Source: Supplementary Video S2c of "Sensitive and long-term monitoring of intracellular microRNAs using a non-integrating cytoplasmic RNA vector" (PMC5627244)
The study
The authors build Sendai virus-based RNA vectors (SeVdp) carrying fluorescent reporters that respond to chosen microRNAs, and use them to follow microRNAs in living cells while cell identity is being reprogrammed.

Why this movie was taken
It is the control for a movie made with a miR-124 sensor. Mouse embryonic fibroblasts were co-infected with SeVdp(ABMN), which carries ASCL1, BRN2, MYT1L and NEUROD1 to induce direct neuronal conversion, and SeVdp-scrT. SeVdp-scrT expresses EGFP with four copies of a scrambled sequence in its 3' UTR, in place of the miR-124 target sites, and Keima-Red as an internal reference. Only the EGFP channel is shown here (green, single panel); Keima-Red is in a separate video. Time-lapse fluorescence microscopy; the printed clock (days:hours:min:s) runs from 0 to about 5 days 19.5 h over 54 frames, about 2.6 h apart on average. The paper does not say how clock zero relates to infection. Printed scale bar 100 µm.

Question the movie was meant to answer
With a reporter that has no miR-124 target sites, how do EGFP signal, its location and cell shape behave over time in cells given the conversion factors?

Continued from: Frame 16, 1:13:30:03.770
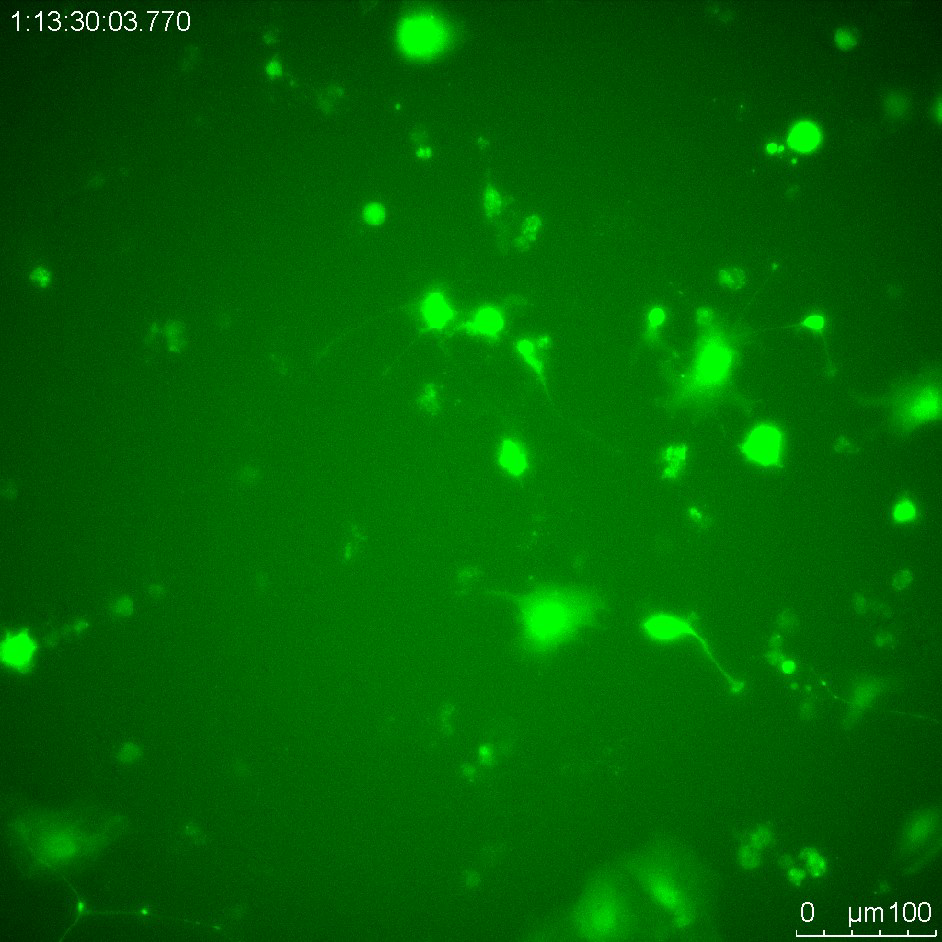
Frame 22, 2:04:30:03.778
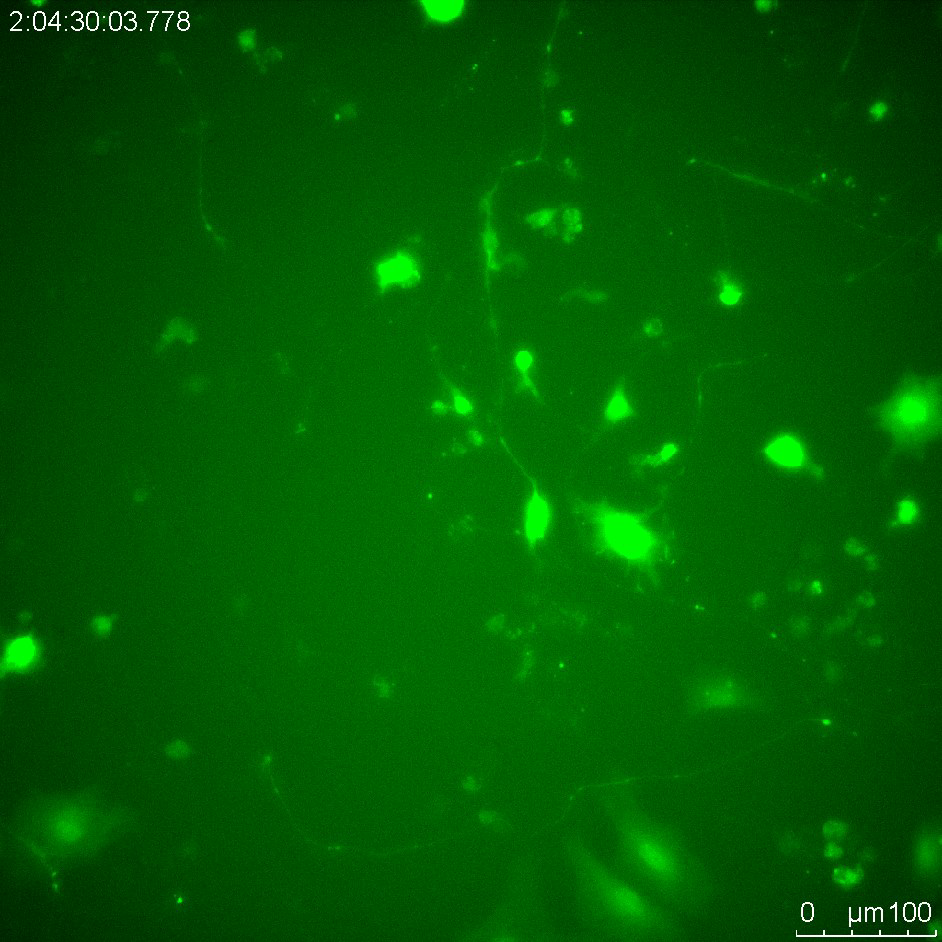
One compact cell has polarised and built the longest process so far, but its far end is unstable. This is the migrating cell below the centre. It reversed direction, losing its thick lower-right process for one up and to the left, which weakens my leading-process migration reading. The new process grew from about 85 to 180 to over 310 µm at 40–60 µm/h, then left the field, while the body moved far less. A finer fibre met the body's opposite side, so the cell may not have had only one process. By clock 2:02 the far end had drawn back as a thick bright segment behind which the shaft was barely visible. A fibre on a similar course now bends, carries swellings and joins another that was already there, so it may be rebuilt, overlapping or shared. A body now lies about 50 µm further up the fibre: the same cell pulled forward, or a small neighbour already there.

Near the bottom, another fibre's tip advanced about 240 µm in 2.5 h, then 100 µm, before turning. The first step, about 95 µm/h, is much faster than the 25 µm/h typical of cultured neurons in other work (PMC6275320). Several fibres have no visible source, so some may be detached fragments.

The broad central cell rounded up, shed fragments and disappeared, probably dying. EGFP stays bright in process-bearing bodies, as expected without miR-124 sites.

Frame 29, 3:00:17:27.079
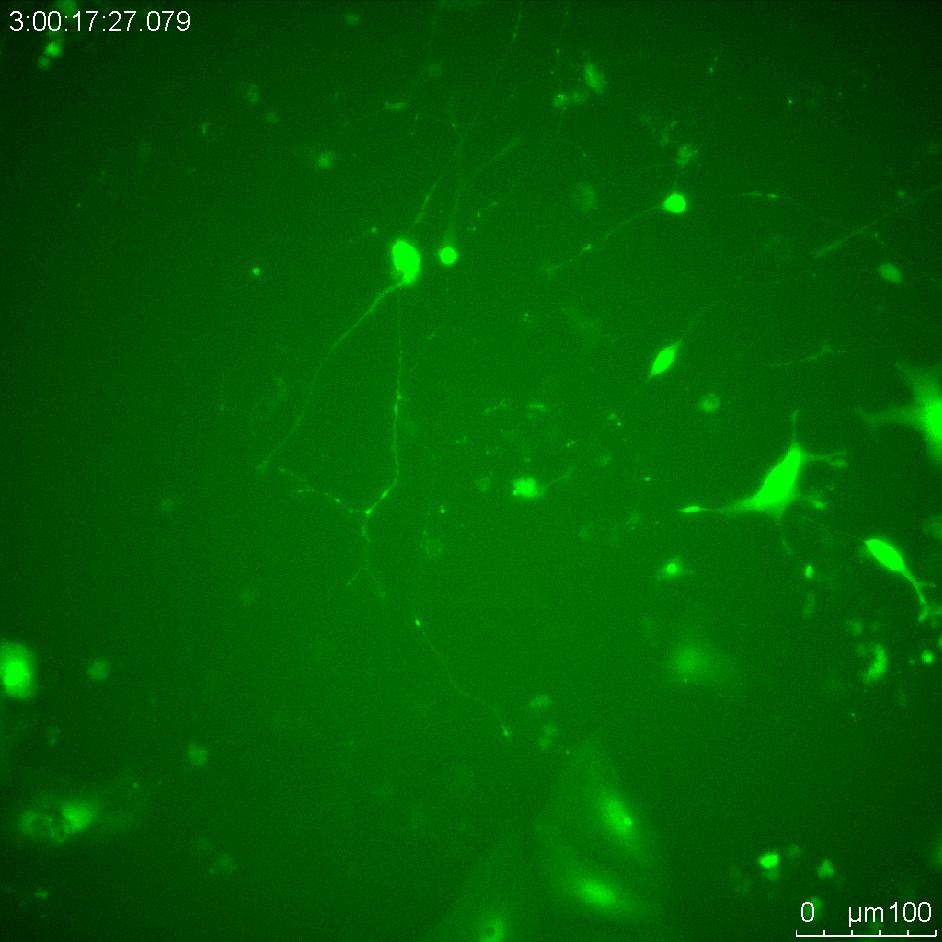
A second cell has become the clearest conversion candidate. The ragged, compact cell above and left of centre started with one short process, barely changed at about 50–70 µm for hours. By clock 2:17 a process about 140 µm long also ran up from its body, absent 2.5 h earlier; the cell either grew it at about 55 µm/h or met an axon arriving from above. After that, two neurites formed below, now roughly 165 and 230 µm and growing near 20–25 µm/h. The longer one's splayed tip has resolved into two branches, probably as microtubules stabilised separate parts of one growth cone. The small neighbour moved away while this neurite stayed put, which favours the larger cell, but its base lay between the two bodies and it could continue the fibre from above, so its owner is unsettled.

The earlier axon-like process was lost within hours, and its cell shifted, rounded and probably fragmented, leaving debris.

The large spiky cell migrated about 120 µm toward the right, becoming multi-armed; its broad arms fit motile fibroblast remodelling or partial conversion. Broad cells persist below. Saturated EGFP in the two-neurite body fits a reporter lacking miR-124 sites, though smaller losses would be hidden.

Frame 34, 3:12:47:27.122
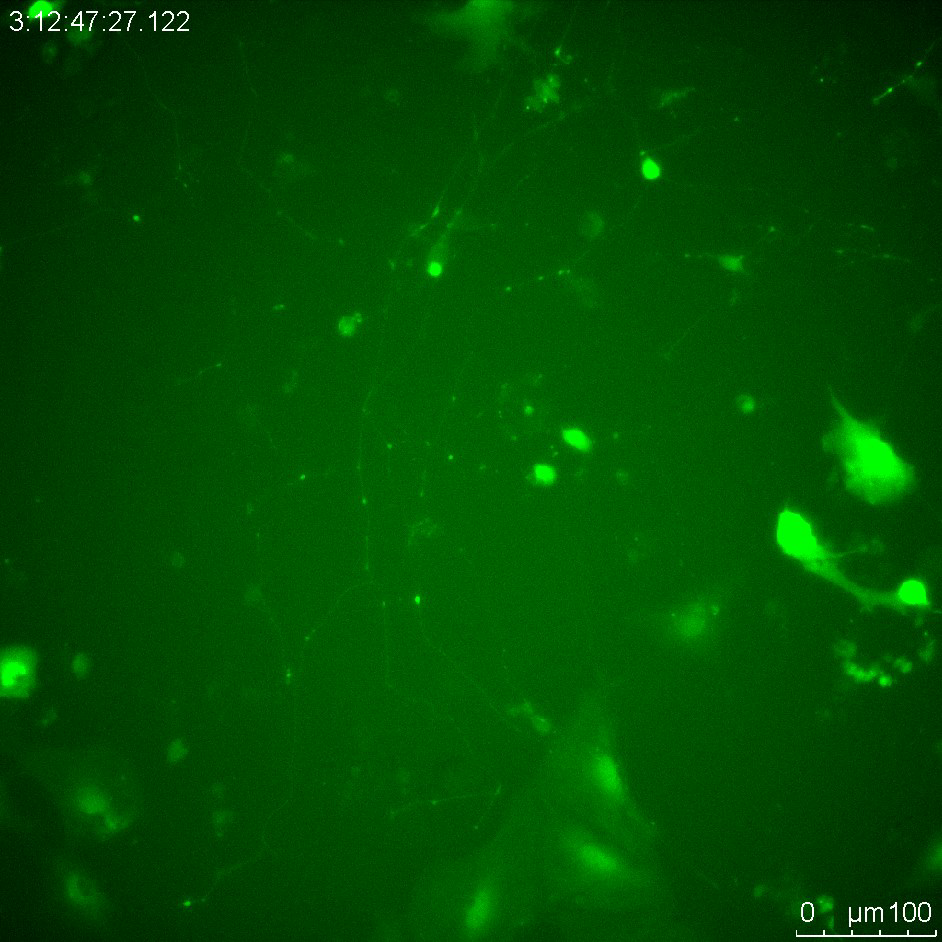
The longer neurite is outlasting its best candidate cell, so another cell may own it. The candidate stayed bright while its shorter neurite advanced at 25–35 µm/h and then stalled; its body moved about 65 µm the same way, leaving the longer fibre behind. It then withdrew and rounded up, and within 2.5 h became a dim, lobed remnant, probably apoptotic. Keima-Red is still bright in that remnant, so EGFP was probably quenched or degraded rather than simply leaking out.

One branch of the longer fibre kept growing at roughly 20–30 µm/h, before and after this collapse, and now ends at lower left. It traces up toward the small round cell and fibres beyond, so another living cell may supply it, although severed axons can grow for hours elsewhere.

The large multi-armed cell has replaced several arms with one thick trunk reaching a neighbour that rounded up, which fits contraction and remodelling better than stable polarity. Bright EGFP in surviving bodies still shows no general reporter silencing.

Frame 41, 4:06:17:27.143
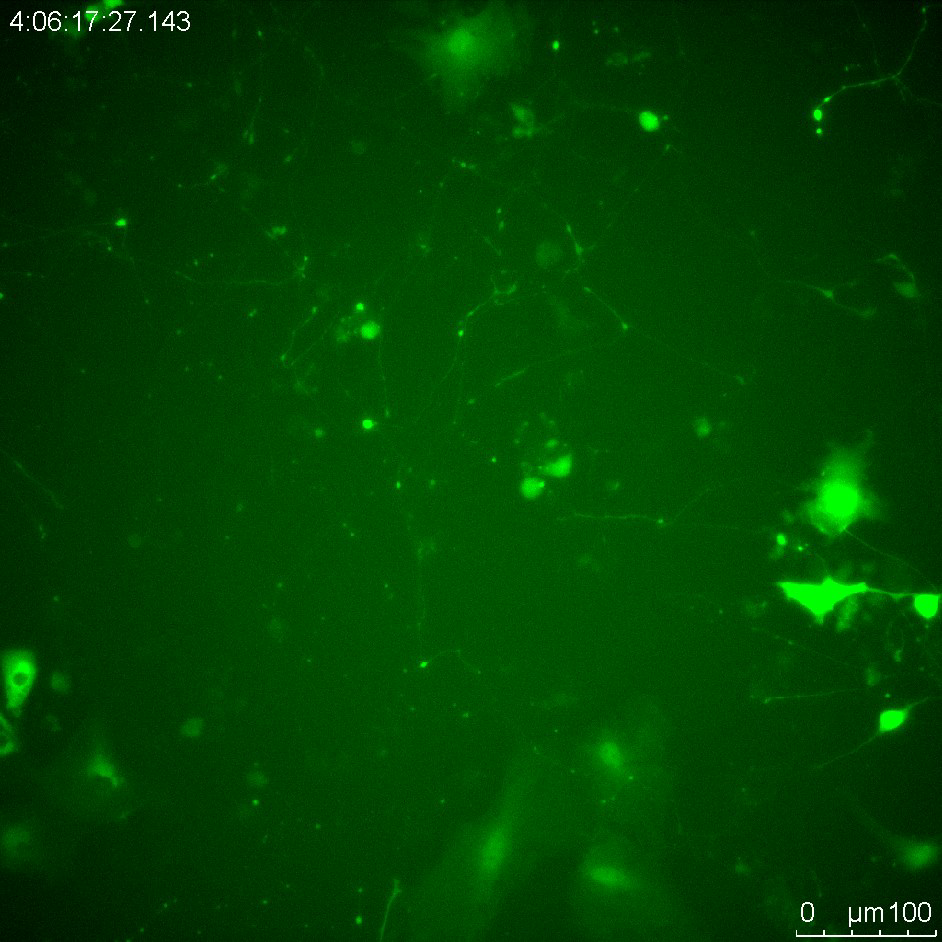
The neurite network is turning over: new processes grow while established ones are lost. The long fibre outlived its candidate cell by about 12.5 h, still branching and reaching the lower left at clock 4:01, then broke into isolated dots within the next 5 h. Keima-Red shows the same dots, so the fibre itself fragmented rather than merely losing EGFP. The small round cell I proposed as its source drifted about 65 µm but stayed bright, so its death does not explain the loss. A delay followed by abrupt beading resembles Wallerian degeneration, which begins within a day in severed axons elsewhere (PMC11724096), so the fibre may have belonged to the dead cell after all.

Late in the interval a new tip near the large bright cells advanced at about 25, then 15 µm/h, giving a process about 150 µm long, as expected of a growth cone. Its source is hidden among debris. A compact, bright cell has entered from the right and slowed, holding fine processes at opposite ends, the longer at least 60 µm: now the best neuron-like candidate with a visible body.

The multi-armed cell's trunk thinned into a cord within about 5 h, then stayed attached to its neighbour as the body spread, fitting contraction under adhesion. A nearby flat cell rounded up and vanished, probably dying or detaching. Bright EGFP in the bipolar cell again fits an untargeted reporter.

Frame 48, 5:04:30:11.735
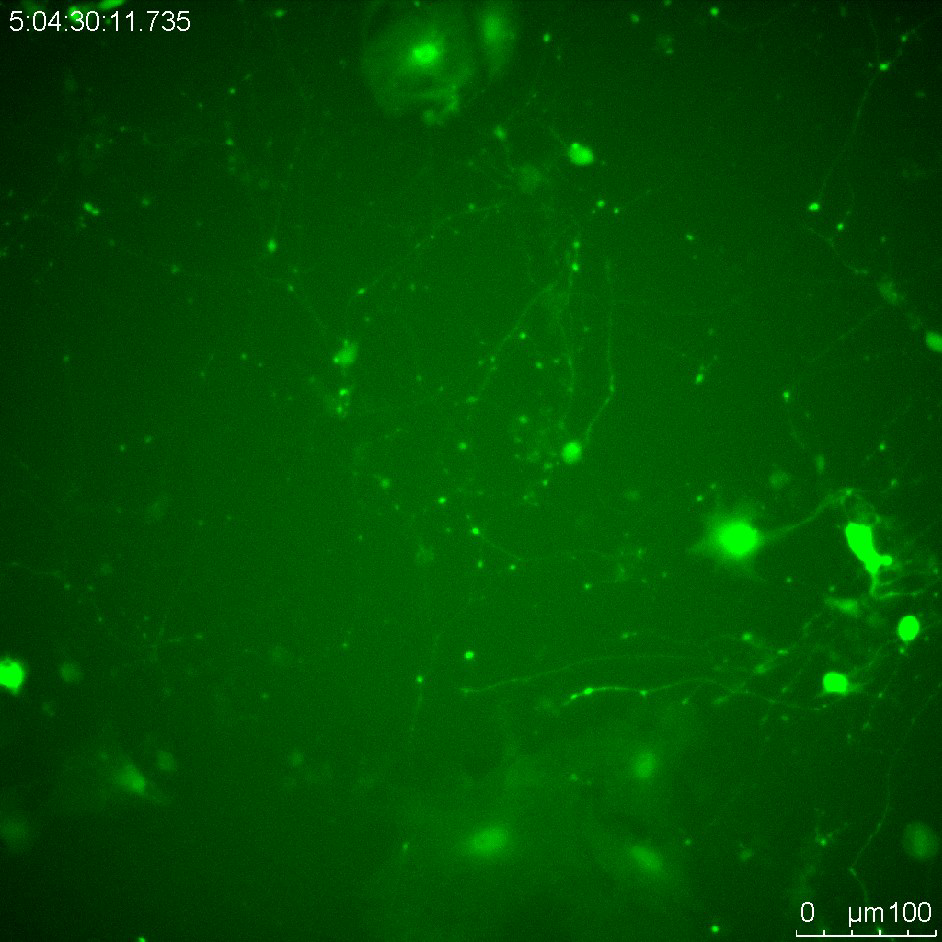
Growth cones remain vigorous, though their fibres thin soon afterwards. One process entered from the lower edge, forked beside a broad cell, then climbed about 120, 85 and 90 µm in successive 2.5 h intervals (35–50 µm/h). Its tip met a vertical fibre and left it as a growth cone with several fingers, suggesting guidance along an existing axon; by clock 4:21 it was thin and beaded.

Near the lower right, two nearly parallel fibres, each roughly 200 µm, then appeared within the last 7 h, the brighter one beaded near its tip. Growth from nearby would require about 30 µm/h, although a brighter background may reveal previously faint fibres. They trace toward the compact, formerly bipolar cell and its crowded neighbours, so their owner is uncertain. That cell had withdrawn its processes by about clock 4:16 while remaining intact and bright, so bipolarity was temporary.

The two large bright cells met and overlapped; then one extended a broad arm and its body moved about 65 µm along it, leaving a 75 µm tail. This fits fibroblast-like migration: a leading protrusion, then contraction pulling the body forward. The other's cord to the round neighbour seems to have detached.

One central round cell broke up. Broad cells below still carry EGFP, showing no general reporter silencing.

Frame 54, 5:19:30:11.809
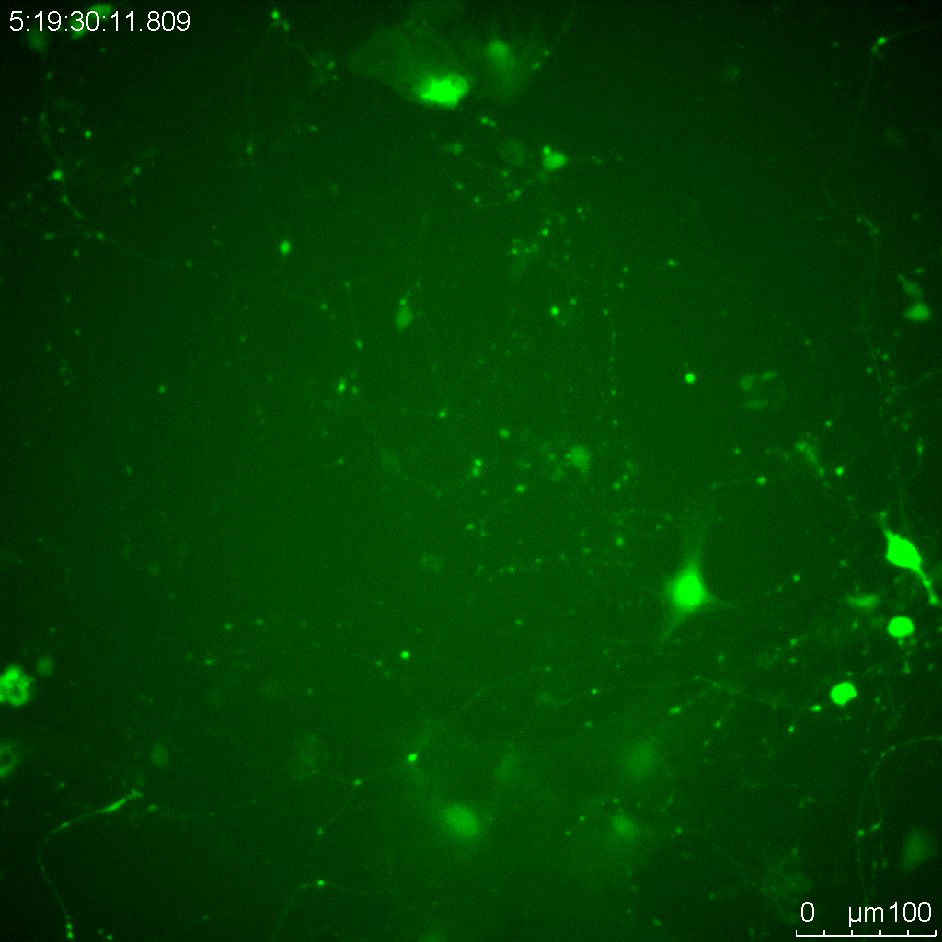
Neurite-like growth continues to the end of the movie, but the fibres still do not stay thick. The parallel pair was really growing: both tips advanced for another 5 h, one at about 27 and then 40 µm/h, the brighter at about 50 µm/h as it turned down over the broad cells and passed around them. Their splayed tips converged below those cells at clock 5:09:30. This weakens my suggestion that a brighter background merely revealed them. Both then thinned to faint, beaded tracks, while the round cells I proposed as sources stayed bright, so local degeneration or withdrawal is likelier than general EGFP loss. Late on, another tip rose from the lower right at about 50 µm/h, then turned toward the edge, and a process with a splayed tip advanced about 95 µm in 2.5 h at lower left. Their sources lie out of view.

The large spiky cell released its tail, formed broad arms and moved about 50 µm, again like a migrating fibroblast. The left-edge cell became a ring of blebs, probably apoptotic. The central round cell lost nearly half its EGFP while its Keima-Red stayed saturated, as in the earlier dying cells.

EGFP thus survives in intact cells to about 5.8 days, as expected without miR-124 sites, but miR-124 was not measured here.

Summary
Two cytoplasmic RNA vectors act in these fibroblasts. One supplies ASCL1, BRN2, MYT1L and NEUROD1, which push nuclear transcription toward neuronal genes; the other makes EGFP mRNA without miR-124 target sites. Many cells already contain diffuse EGFP at clock zero. Over the first 10 h they round, spread and test short-lived processes. From 10 to 17.5 h a neurite-like fibre grows to about 300 µm, its tip forking like a growth cone, and by 1:01:00 several small cells bear branched processes. Most are later withdrawn or lost, and many bodies bleb, fragment and dim, probably by apoptosis. Saturated EGFP shrinks from about 6% to 0.5% of the field by 3:12:47, leaving few bright bodies among a sparse network of long, fine fibres, whose growth probably depends on actin-driven tips backed by microtubules. To 5:19:30 new tips still advance, mostly at 25–50 µm/h, while older fibres become beaded and faint. Broad or spiky fibroblast-like cells persist throughout, so conversion looks incomplete and mixed with heavy death.

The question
Partly answered. EGFP stays bright and diffuse in the few intact compact bodies to 5.8 days and fills bodies and processes, while cell shape shifts from round, compact or broad (0 h) to branched (1:01:00), then to few bodies among long fibres (3:12:47) that are largely beaded by 5:19:30. The signal is not constant overall: saturated bodies fall from about 47 to 5. In the companion Keima-Red video of this field, dying remnants that dim in EGFP stay bright in Keima-Red, so part of the loss is an EGFP-specific effect of death, probably acid quenching or breakdown, and Keima-Red brightness alone does not mark living cells. Late broad cells dim in both channels, fitting spreading or lower expression. The miR-124 sensor movie differs: about 9 of 31 Keima-Red-bright bodies here are still EGFP-bright at the end, against 0 of 23 there, and fibre EGFP relative to Keima-Red is about 0.3 here against 0.1 there. That supports persistence because target sites are absent, but it rests on one field each, with saturation and few cells followed throughout; miR-124 and neuronal markers are not measured.

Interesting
First, one fibre kept growing at 20–30 µm/h after its presumed source cell collapsed (around 3:12), lasted about 12.5 h, then broke into dots within 5 h in both EGFP and Keima-Red. The delay and abrupt breakup fit a severed axon undergoing Wallerian degeneration; another cell that withdrew support fits too. The small cell I had proposed as owner stayed bright, so I lean slightly to the severed axon, with low confidence. Sparse membrane labelling, laser axotomy and SARM1 loss would separate them.

Second, fine fibres become rows of bright beads by 5:19:30. This could be axon degeneration or varicosities on living axons; faint threads still join some beads, but the earlier fibre clearly fragmented, so I moderately favour degeneration. Calcium imaging and tubulin staining would test it, if the axons are neuronal.

Third, process-bearing and fibroblast-like cells coexist, all with EGFP. Uneven dose of the factor vector, carried separately from the reporter, could cause this; in glia, NeuroD1 level strongly sets conversion efficiency (PMC9606360). Different starting cells or cell-cycle states could too. Mixed fates are likely; the cause is a guess. Measuring both vector RNAs and TUJ1 in the same tracked cells would test it.

